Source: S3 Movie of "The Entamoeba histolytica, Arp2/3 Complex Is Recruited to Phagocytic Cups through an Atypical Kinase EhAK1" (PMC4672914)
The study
The authors examine how the parasitic amoeba Entamoeba histolytica takes up other cells, and ask whether EhARPC1, a subunit of the actin-branching Arp2/3 complex, has a part in it. They use red blood cells as the main target, with fixed-cell staining, live imaging, antisense knockdown and binding assays.

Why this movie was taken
It tests a second kind of target, mammalian cells. Living E. histolytica trophozoites expressing GFP-EhARPC1 (green) were mixed with live Chinese hamster ovary (CHO) cells labelled with CellTracker Blue CMAC dye (blue), about two CHO cells per amoeba, in a glass-bottom dish at 37 °C. Single panel, fluorescence confocal time-lapse, 132 frames. The printed clock runs from 0 to 2.620 s, about 20 ms per frame; the methods state a 10 ms interval, so the exact rate is uncertain. Scale bar 10 µm.

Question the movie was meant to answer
Where is GFP-EhARPC1 in the amoeba while it is among CHO cells, and does its distribution change over time, particularly where the amoeba contacts a CHO cell?

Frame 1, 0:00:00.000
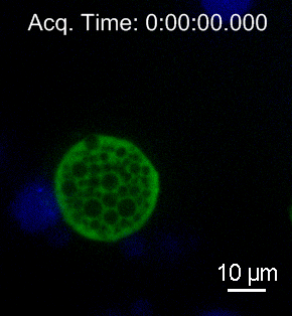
The amoeba is a voracious phagocyte: it grips host cells, largely through its Gal/GalNAc lectin, then pushes its actin cortex around them as a cup, or nibbles pieces off living cells (trogocytosis). In other cells, the Arp2/3 complex drives such protrusions by nucleating branched actin, with ARPC1 as one of its subunits. GFP-EhARPC1 therefore tests whether the complex gathers where the amoeba meets a CHO cell, although it reports where the protein is, not whether it is building filaments.

At the start, the trophozoite is rounded, about 27 µm across, with no pseudopod or phagocytic cup in this plane. GFP-EhARPC1 fills the cytoplasm and is somewhat stronger in a continuous-looking cortical band, which fits a soluble pool plus a cortical share, though the vacuole-free outer cytoplasm could also look brighter. Numerous round vacuoles exclude the protein, as expected of this endocytically active cell; none clearly contains CMAC dye, so there is no sign of earlier CHO uptake. One dim compartment lies right at the surface, interrupting the band; it could be a vacuole or a surface invagination. A CMAC-labelled CHO cell lies against the surface about a quarter-turn away from that compartment, perhaps slightly out of focus, and EhARPC1 is not enriched there: the cortex facing it is, if anything, slightly dimmer than the rest.

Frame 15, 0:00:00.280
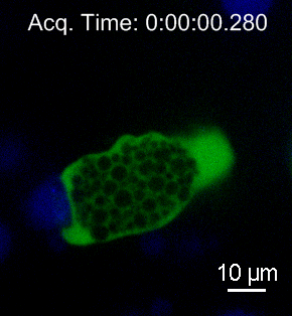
The trophozoite has engaged the CHO cell and begun to form what looks like a shallow phagocytic cup. Its first response is a thick, vacuole-free crescent facing the CHO cell at 0.060–0.120 s, in which GFP-EhARPC1 reaches about 1.2–1.3 times its level in the free cortex, the first sign of accumulation at the contact. The crescent's middle then thins, leaving a ridge on each side, and by 0.160 s its EhARPC1 is back near the level of the free cortex. The face turns concave against the CHO cell between two vacuole-free arms, the lower one bulkier, with a thinner rim along the cup base, where Arp2/3 could drive actin assembly.

Small rounded bulges appear on the upper flank from 0.200 s. Beyond the opposite pole, haze sharpens from 0.240 s into a broad, vacuole-free lobe, so it probably grew partly out of plane; it may be a pressure-driven bleb, as in other studies of this amoeba. Without touching a visible target it becomes brighter than the arms by 0.280 s, so brightness there may be cytoplasm flowing in rather than specific recruitment, and the early crescent could have the same cause. No CMAC dye has entered.

The dim surface compartment becomes rimmed by EhARPC1, favouring a vacuole. These movements are implausibly fast for this amoeba, so the clock probably understates elapsed time.

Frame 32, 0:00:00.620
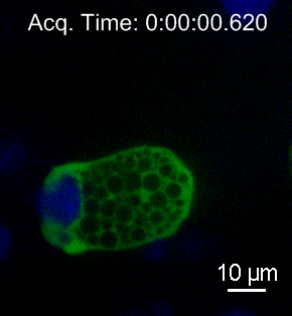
The trophozoite is now engulfing the CHO cell, and the shallow cup has become a deep one. From 0.400 s its two arms lengthen along the CHO cell's flanks. By 0.560 s a thin veil of GFP-EhARPC1 appears to surround it in this plane, but at 0.620 s CMAC signal again reaches the outer margin between the arm tips, so closure is not established. The arms do most of the advancing, while the CHO cell shifts only slightly inward.

EhARPC1 persists in the arms and along the cup base, placing the complex where branched actin could extend and shape the cup. As the cup deepens, however, the base becomes dimmer than the cortex elsewhere, falling to about 0.7–0.8 of it by 0.560–0.620 s, so the complex is not selectively enriched at the base at this stage.

The opposite lobe shrinks by 0.400 s and is gone from this plane at 0.440 s, leaving haze that suggests it partly moved out of focus. Vacuoles then fill that pole behind a thin cortex. Its brightness vanishing with the clear cytoplasm supports filling rather than stable recruitment. A small compartment with faint CMAC signal in the lower arm could be ingested material or overlap with a CHO cell out of focus.

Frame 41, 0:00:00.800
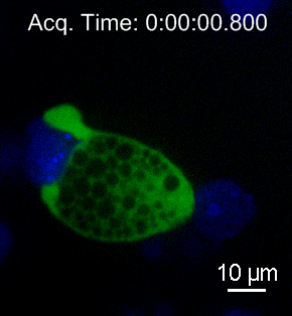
The trophozoite has not closed its cup; it loses ground on the first CHO cell while contacting a second. From 0.640 to 0.720 s the first CHO cell bulges out as the arms come to cover less of it, probably through partial retraction, though a shift in cell height could contribute. The upper arm then swells by 0.800 s into a vacuole-free, necked lobe over the CHO cell, more like a pressure-filled bleb than a thin actin sheet.

At the opposite pole, a tapered tip reaches a second CHO cell by 0.680 s. It shortens into a blunt contact, and that cell moves with the turning pole, suggesting adhesion. Beside this tip a round compartment about 5 µm wide, empty of cytoplasm and CMAC and outlined by a faint EhARPC1 rim, stands out from the surface at 0.680–0.760 s; it could be a vacuole bulging outward. GFP-EhARPC1 is bright in the tip, pole and lobe but dim at the cup base, at times little more than half the level of the free cortex, so vacuole-free cytoplasm again accounts for much of the pattern.

Both CHO cells contain CMAC puncta, so these need not reflect attack. The faint CMAC compartment noted in the lower arm does not persist, favouring overlap over ingestion.

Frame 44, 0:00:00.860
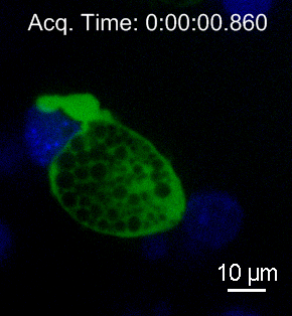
The trophozoite is abandoning the two-armed cup for a one-sided grip. Its lower arm flattens from 0.820 s and by 0.860 s is only a slightly thickened cortex, while the contact face changes from concave to nearly straight. The first CHO cell nevertheless stays against that face and the upper lobe and moves with them as the amoeba turns, so adhesion probably persists even though wrapping has failed on one side.

The upper lobe changes little until 0.840 s, then abruptly sends a rounded extension across the CHO cell. Its tip overlaps CMAC signal, probably because it rides above or below the cell; this is not evidence of ingestion. A small bud also emerges at the lobe's root, away from the CHO cell. Such budding fits pressure-driven blebbing, though actin could still contribute.

GFP-EhARPC1 fills these protrusions rather evenly, without a brighter edge at the CHO contact, and the contact face keeps only a thin rim. Cytoplasmic filling therefore remains the simpler reading. The second CHO cell still follows the opposite pole, but no cup forms there.

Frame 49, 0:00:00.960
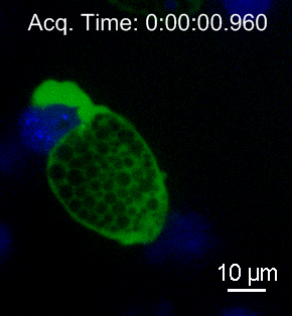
The trophozoite is shifting its clear cytoplasm outward, turning the necked upper lobe into a broad cap over one side of the first CHO cell. By 0.900 s the distal extension has swollen while the proximal bulge has shrunk. By 0.920 s they form one arch, and by 0.960 s the cap is widest beyond a narrow neck, its underside moulded to the CHO cell. This redistribution suggests pressure-driven flow, with adhesion probably helping the cap conform; actin may also shape it. Vacuoles stay behind the neck, and the small root bud merges into its base.

GFP-EhARPC1 moves with this cytoplasm and fills the cap evenly, without a brighter contact edge, so targeted recruitment remains unproven. The CMAC overlap at the tip is gone by 0.880 s, further weakening ingestion as its cause. The CHO cell's outer and lower sides remain uncovered.

The body continues to turn, and the second CHO cell follows its opposite pole while blurring, probably leaving focus. Small protrusions appear on that pole and flank, but no second cup forms.

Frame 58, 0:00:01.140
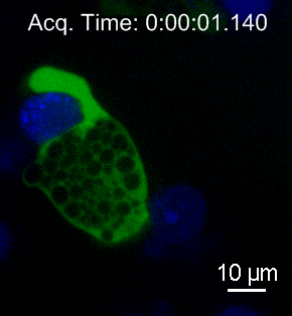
The trophozoite has reshaped its neck and cap into one continuous curved arm, strengthening its one-sided hold without engulfing the first CHO cell. Clear cytoplasm spreads through the widening neck, so by 1.120 s the arm wraps the upper and inner sides of the CHO cell, whose pointed inner corner has rounded to match. The tip gains little ground around the outer side. GFP-EhARPC1 still fills the arm evenly, with no brighter edge at the contact, so Arp2/3 may shape the arm but local recruitment is not shown.

Beyond the lower end of the contact, the flank raises two lips around a dark compartment from 1.000 to 1.080 s. By 1.120 s a thin EhARPC1 rim encircles a protruding compartment, about 5 µm wide and without CMAC. This could be a fluid-uptake cup closing or a vacuole bulging outward; one plane cannot decide.

The second CHO cell sharpens, so its earlier blurring was temporary. It stays beside the opposite pole, without a cup.

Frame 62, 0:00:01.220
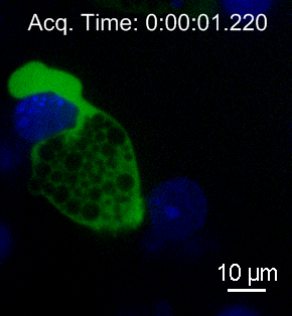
The trophozoite is again pumping clear cytoplasm into the far part of its arm, so the even arm was a passing shape and a necked cap is re-forming over the first CHO cell. The arm first thickens in its middle by 1.160 s. It then develops a shoulder at 1.180 s and swells toward the tip from 1.200 s, ending as two rounded lobes while the neck thins. This outward transfer supports pressure-driven flow, possibly with contraction behind it. The cap overhangs the CHO cell without curling down its outer side, so engulfment has not advanced; the CHO cell moves with the amoeba and becomes more angular, consistent with being gripped and squeezed.

GFP-EhARPC1 fills the cap evenly. A bright wedge persists at the CHO cell's inner corner, but it could be trapped clear cytoplasm.

The protruding flank compartment sinks back and its rim fades, fitting a withdrawn vacuole, fluid uptake or focus change. The opposite pole draws slightly away from the second CHO cell, so that contact is weak at best.

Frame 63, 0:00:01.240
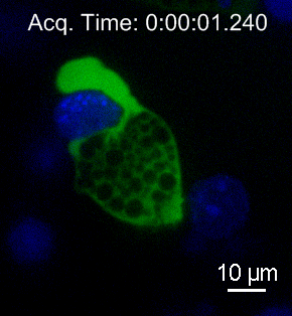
The trophozoite keeps its one-sided grip, but the cap stops gaining ground and the lower edge of the contact begins to rise again. All the cells jump together, so the field was probably recentred; this is not migration, and only relative changes count.

Relative to the first CHO cell, the cap tip draws back about 2 µm and no longer overhangs its outer side. The shoulder near the neck smooths away, leaving an arm that tapers into the body. Clear cytoplasm is probably still being redistributed, though a focus change could contribute. GFP-EhARPC1 fills the arm evenly, without a brighter contact edge.

At the lower edge of the contact, a small vacuole-free lip becomes more prominent and carries EhARPC1. It could be a fresh attempt at the lost lower arm, with Arp2/3-driven actin as one possible cause, but it is too small to call a cup. No CMAC has entered, and the opposite pole remains slightly apart from the second CHO cell.

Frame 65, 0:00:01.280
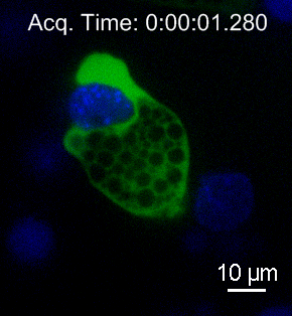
The trophozoite is rebuilding the lower arm it lost, so the first CHO cell again sits in a shallow two-sided cup. The lip thickens slightly by 1.260 s, then by 1.280 s bulges into a rounded lobe about 5 µm across beneath the CHO cell, and the contact face turns concave again. Unlike the clear upper cap, this lobe holds a dim compartment rimmed by GFP-EhARPC1. A vacuole carried into the bulge is the likeliest reading; its faint CMAC tint could come from a CHO cell out of focus nearby, so it does not show ingestion.

The cap shortens and rounds up, its tip drawing back another 1–2 µm, so the far side stays uncovered. EhARPC1 lines the cup base as a continuous band about 1.7 times as bright as the free cortex, a contact-side accumulation that places Arp2/3 where it could support actin assembly. The band is still only about two-thirds as bright as the cap's bulk cytoplasm, so a layer of vacuole-free cytoplasm pressed against the CHO cell could also explain it.

The opposite pole loses much of its clear wedge and separates further from the second CHO cell, arguing against firm adhesion there.

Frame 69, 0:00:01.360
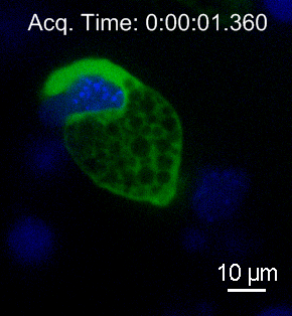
The trophozoite re-encloses the first CHO cell by throwing its upper cap into a long arm. A hazy GFP-EhARPC1 extension beyond the cap at 1.300 s sharpens by 1.320 s into a curved lobe that has advanced roughly 9 µm, probably partly by entering the focal plane. The burst then slows. The arm thins and evens out as vacuoles reach its root, consistent with clear cytoplasm flowing toward the tip.

The lower lobe broadens into a vacuole-filled shoulder, so the cup is now deep, though its mouth stays open. The CHO cell narrows inside, while dim, blurred CMAC signal extends through the mouth. This could be the same cell being squeezed and elongated, or another cell out of focus; no bite is separated. The lower vacuole's CMAC tint disappears by 1.300 s, weakening ingestion further.

EhARPC1 holds its band along the base and lower wall of the cup, at 1.6–1.8 times the free cortex throughout this interval. That persistence fits Arp2/3 supporting the cup, but the clear arm is about 1.5 times brighter still, so filling by vacuole-free cytoplasm is not excluded.

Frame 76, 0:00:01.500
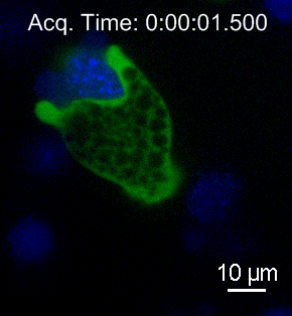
The trophozoite swaps which side of its cup is advancing: the long upper arm leaves this plane while a new lower arm grows under the first CHO cell. The upper arm peaks in its middle at 1.380 s, and CMAC signal fills a gap there at 1.400 s. The distal piece then blurs and almost vanishes by 1.500 s, leaving a short stump. It probably arches above or below the CHO cell, with some retraction possible; severing is not shown. Closure is still not established.

The lower lip becomes a stubby point by 1.440 s, then a necked, vacuole-free lobe about 7 µm long, more bleb-like than sheet-like. Clear cytoplasm also widens the opposite pole from 1.400 s, narrowing its gap to the second CHO cell without a cup.

GFP-EhARPC1 fills all three protrusions, even away from the target, consistent with cytoplasmic filling. The continuous band along the cup base also persists and brightens slightly, reaching about twice the free cortex at 1.420–1.440 s and still about 1.5 times at 1.500 s. This is the strongest sign so far of contact-associated Arp2/3, though the band stays dimmer than the clear lobes, so trapped clear cytoplasm could contribute. No CMAC-labelled bite has separated.

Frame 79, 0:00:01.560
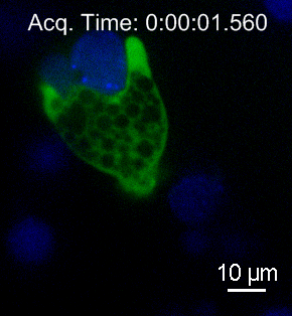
The trophozoite resumes a two-sided grip, with both arms of the cup now held up against CMAC-labelled material. The upper stump lengthens into a vacuole-free finger, roughly 10 µm long, straight along the first CHO cell's flank. The lower lobe swings toward the target and loses its neck as a dim vacuole-like compartment enters its base, as expected when clear cytoplasm gives way to vacuolated cytoplasm.

The CHO cell looks larger, rounder and poorer in puncta, while the amoeba's vacuoles sharpen, so a change of level probably contributes. The dim CMAC body by the lower arm now has its own outline, favouring a neighbouring cell, though a pinched lobe remains possible; nothing has separated.

GFP-EhARPC1 fills both arms, but its base band thins as vacuoles crowd it, dropping to about 1.2 times the free cortex and leaving a bright wedge beneath the CHO cell. The accumulation at the contact is therefore not constant.

The opposite pole narrows and withdraws, yet the second CHO cell follows it by about 4–5 µm across a visible gap. Another small CMAC-labelled body only about 12 µm away does not move, so an out-of-plane tether is likelier than fluid drag.

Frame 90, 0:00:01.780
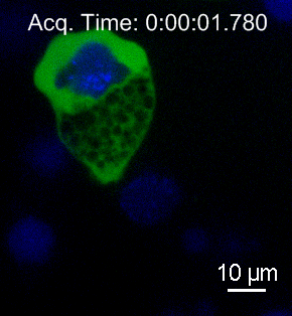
The trophozoite now encircles the first CHO cell, the fullest enclosure so far in this plane. At 1.580–1.600 s a hazy GFP-EhARPC1 veil already slants from the lower arm across the mouth, then fades, a first covering that probably lies mostly out of plane. Both arms persist to 1.640 s, then the upper one swells into a broad lobe by 1.700 s while the lower one lengthens and later rounds up. At 1.740 s haze appears over the dim CMAC body between them, and by 1.780 s a continuous ring, about 3–7 µm thick, bridges the mouth. One plane cannot prove a sealed phagosome.

The CHO cell's profile shrinks and becomes angular, consistent with squeezing or a level change. The dim body disappears from outside, but a dim pocket inside the ring carries about the same CMAC signal as that body did, well above the amoeba's vacuoles, so part of the body may be enclosed too.

The band at the cup base recovers to about 1.5 times the free cortex at 1.600–1.660 s, then falls close to it by 1.720 s. The finished ring is vacuole-free and evenly filled, without a brighter inner edge, so cytoplasmic filling still explains its brightness. The tapered rear draws the second CHO cell about 12 µm along without a cup, while other CHO cells stay still, again suggesting a tether.

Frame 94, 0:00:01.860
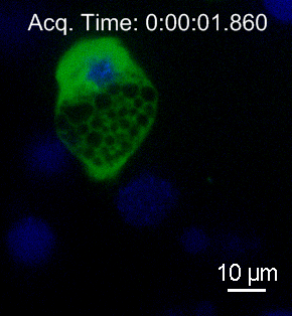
The trophozoite keeps the first CHO cell enclosed, and its cytoplasm now appears to close over one face of it. The ring stays unbroken while the CHO profile shrinks from roughly 15–19 µm to 7–8 µm across, mostly between 1.800 and 1.820 s, and its edges blur into GFP-EhARPC1. A cell cannot lose that much volume so quickly, so the plane is probably passing near the top or bottom of the CHO cell; vacuole profiles also change. Squeezing out of this plane could contribute. Enclosure now looks more three-dimensional, but the opposite face is unseen, so a sealed phagosome remains unproven.

The dim pocket beside the CHO cell loses its CMAC signal as it narrows to a slit by 1.820 s and nearly disappears. With the plane moving, this cannot separate trapped fluid from the edge of an enclosed piece of the dim body.

EhARPC1 fills the clear surrounding cytoplasm evenly. A small brighter patch edges the CHO cell near the base, but no rim encircles it, so selective Arp2/3 recruitment is still not shown. The rear becomes blunter, without forming a cup on the second CHO cell.

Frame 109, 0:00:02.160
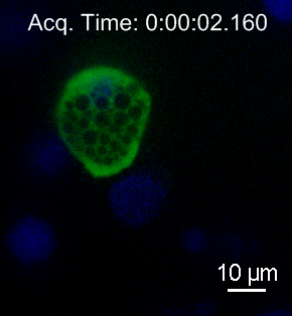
The trophozoite holds the first CHO cell inside its body and rounds up around it, as expected of an amoeba drawing in a completed meal. The CHO profile is faint and small at 1.920 s, then widens to a round, punctate disc about 12 µm across by 2.120 s and shrinks again by 2.160 s. This reversal supports the earlier view that the plane moved relative to an intact CHO cell. EhARPC1-containing cytoplasm surrounds it at several levels, making complete engulfment more likely, though phagosome sealing remains unproven.

Clear cytoplasm over the CHO cell thins as vacuoles crowd in, while another clear band thickens at the rear, suggesting redistribution. No GFP-EhARPC1 rim marks the CHO cell's inner boundary. From 2.000 s that boundary is only about 0.7 as bright as the free cortex, the reverse of the open cup, so any Arp2/3 enrichment at the cup apparently did not persist here.

A vacuole-like compartment with an EhARPC1 rim and no CMAC bulges from the same flank at 1.900–1.940 s and again at 2.040–2.140 s, so this is a recurring event, perhaps a vacuole pressed against or emptying at the surface. The CMAC tint over a vacuole at 2.160 s is probably out-of-focus CHO signal. The rear nears the second CHO cell without forming a cup.

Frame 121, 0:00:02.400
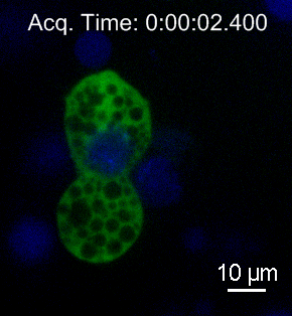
The trophozoite carries its whole meal through its cytoplasm while apparently pouring itself into a new lobe. By 2.280 s the first CHO cell is a sharp, roughly 16 µm disc surrounded by amoeba, so its earlier small profiles were off-centre sections, not shrinkage. It then travels about 14 µm rearward between 2.320 and 2.400 s, ending blurred at the waist. Its CMAC puncta predate uptake, so they do not indicate digestion.

Beyond the rear, a hazy, separate-looking patch of GFP-EhARPC1 at 2.280–2.320 s becomes a vacuole-filled body over 20 µm across by 2.360 s. A second trophozoite entering focus is possible, but the waist broadens, the upper body narrows and the meal moves toward it, favouring cytoplasmic flow within one cell.

A thin EhARPC1 rim lines the CHO cell's lower side at 2.280–2.320 s. It is no brighter than the cortex, so it may be squeezed cytoplasm. A round CMAC-labelled cell about 10 µm wide comes into focus just beyond the amoeba's other end from 2.280 s; it could be the dim neighbour that disappeared as the ring closed, left outside. The second CHO cell is nudged aside, without a cup.

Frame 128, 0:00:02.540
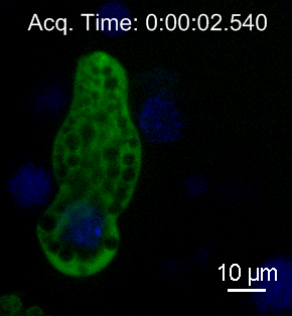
The trophozoite is now crawling with its meal on board, throwing out a leading lobe and streaming its contents into it. A small vacuole-free bud at 2.420 s blurs, then is replaced by 2.460 s by a clear lobe on the other side of the front, about 14 µm wide by 2.480 s. Vacuoles follow, and the engulfed CHO cell squeezes through the neck into the lobe by 2.540 s, leaving a clear crescent at the front. Allowing for field recentring, the meal advances roughly 35 µm, about twice as far as the front and much farther than the tapering rear, so cytoplasmic flow carries it, probably driven by rear contraction. Its passage through the waist makes a second trophozoite very unlikely there and strongly supports complete uptake.

GFP-EhARPC1 is brightest in this target-free lobe, again fitting cytoplasmic filling, though Arp2/3 could help build its cortex. A small bright patch also marks the tip of the rear by 2.500 s. The meal's trailing side carries a hazy crescent of mixed EhARPC1 and CMAC signal, probably overlap at its curved edge, not a distinct coat. The small CHO cell beyond the rear shifts several micrometres after it while other CHO cells stay still, so it is perhaps tethered.

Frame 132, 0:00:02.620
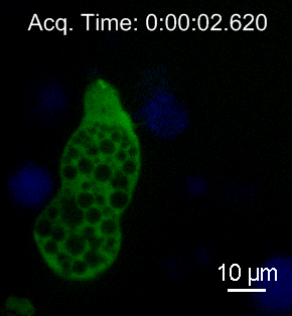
The trophozoite is hauling in its rear while its front nearly stalls: the tapering tail shortens about 7 µm, but the leading edge gains only about 1 µm. Vacuoles leave the tail and crowd the front, thinning its clear crescent, which fits rear contraction pushing the contents forward. The meal vanishes by 2.560 s as vacuoles sharpen, so it probably left the focal plane; expulsion is not shown. A large pale compartment lies near its last position but carries no CMAC, so it cannot be identified as the phagosome.

GFP-EhARPC1 fills the cleared tail brightly, showing that vacuole-free cytoplasm is not unique to advancing lobes. A small spot at the tail tip stays brighter than its surroundings, as the rear tip has been since about 2.500 s, suggesting real local concentration, although folded membrane could contribute. By 2.600 s, a faint EhARPC1-containing thread runs from a flank shoulder toward the second CHO cell, the one that has trailed the amoeba, probably a retraction fibre or adhesive tether, supporting out-of-plane attachments.

Overall, EhARPC1 was present throughout the engulfing cup and rose at the CHO contact at first touch and again during the later cup, but never above the level of clear cytoplasm, and it did not remain there after uptake.

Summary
The amoeba feeds by adhering to a cell and pushing its actin cortex and clear cytoplasm around it. In other cells, Arp2/3 builds the branched actin for such cups. Clock times probably understate real time: the meal streams about 35 µm in 0.14 s, whereas stimulated trophozoites crawl at about 1 µm/s in other work [PMC6117912].

A rounded trophozoite touching a CHO cell (0.000 s) thickened its cortex against it (0.060–0.120 s), then formed a shallow cup by 0.280 s and a deep one by 0.620 s. One arm then flattened (0.800–0.860 s), but the amoeba kept a one-sided grip while clear cytoplasm surged repeatedly through the upper cap (0.960–1.240 s). A lower arm regrew at 1.280 s, both arms advanced in turn, and a ring of cytoplasm closed around the CHO cell in this plane by 1.780 s. At 1.860–2.280 s the CHO cell's profile shrank and widened again, fitting different levels through an enclosed, intact cell. By 2.540 s it had streamed through the amoeba's waist into a leading lobe, strongly supporting whole-cell uptake. It left view by 2.560 s, probably by leaving focus, while the rear contracted. Phagosome sealing was not shown directly. Elsewhere, this amoeba takes in live mammalian cells mainly by nibbling and dead ones by phagocytosis [PMC5524646]; CMAC does not show whether this CHO cell was still alive.

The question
Partly. GFP-EhARPC1 is cytoplasmic, excluded from vacuoles, and present in the cortex, the cup base and both arms, then throughout the cytoplasm around the enclosed cell (1.780–1.860 s). Its level at the contact changes with the stage of uptake. Relative to the free cortex, the contact rises to about 1.3 times at first touch (0.080 s), falls to 0.55–0.8 as the first cup deepens and then opens (0.460–0.700 s), climbs to 1.5–2 times during the second cup (1.240–1.500 s), dips to about 1.2 (1.560 s), recovers to about 1.5 (1.600–1.660 s), and drops to about 0.7 after uptake (2.000–2.260 s), with only a faint partial rim later (2.280–2.320 s). So EhARPC1 does gather at the contact, but transiently. Selective recruitment is not established, because the contact band never exceeds clear cytoplasm, arms and caps fill evenly without a brighter target edge, and target-free lobes and the cleared tail are also bright (0.280, 2.540, 2.620 s). The paper's movie of pseudopods without targets shows equally strong bright lobes, about twice the typical cytoplasm, like the arms around red cells in its companion movie. Without a free-GFP or membrane reference, local enrichment cannot be separated from filling.

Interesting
First, the amoeba lost one arm of its cup, kept its grip, and later rebuilt the arm (0.800–1.280 s), and the contact band was strongest only in this second, successful attempt. Adhesion may outlast failed wrapping and permit retries. A second CHO cell likewise trailed the opposite pole by about 12 µm while its neighbours stayed still (1.560–1.780 s), so grip without a cup may be common. I am fairly sure of the sequence, though focus shifts contribute. Fast volumetric imaging with galactose to block the Gal/GalNAc lectin would test it.

Second, the arms often swelled as necked, vacuole-free lobes (0.800–1.220, 1.500 s), suggesting that pressure-driven blebbing helps engulfment alongside actin polymerisation. I am moderately sure. Imaging F-actin and membrane together, with myosin II inhibited or Arp2/3 inhibited by CK-666, which reduces Arp2/3-dependent structures in this amoeba [PMC5986921], would separate the two; early blebs should lack cortical actin.

Third, a small EhARPC1 spot stayed brighter than its surroundings at the rear tip (2.500–2.620 s). It could mark actin remodelling at the uropod, which concentrates the actomyosin cytoskeleton in this amoeba [PMC10217974], or folded membrane. My confidence is low, from one cell. Ratio imaging against free cytosolic fluorescent protein and a membrane dye, with F-actin labelling, would decide.

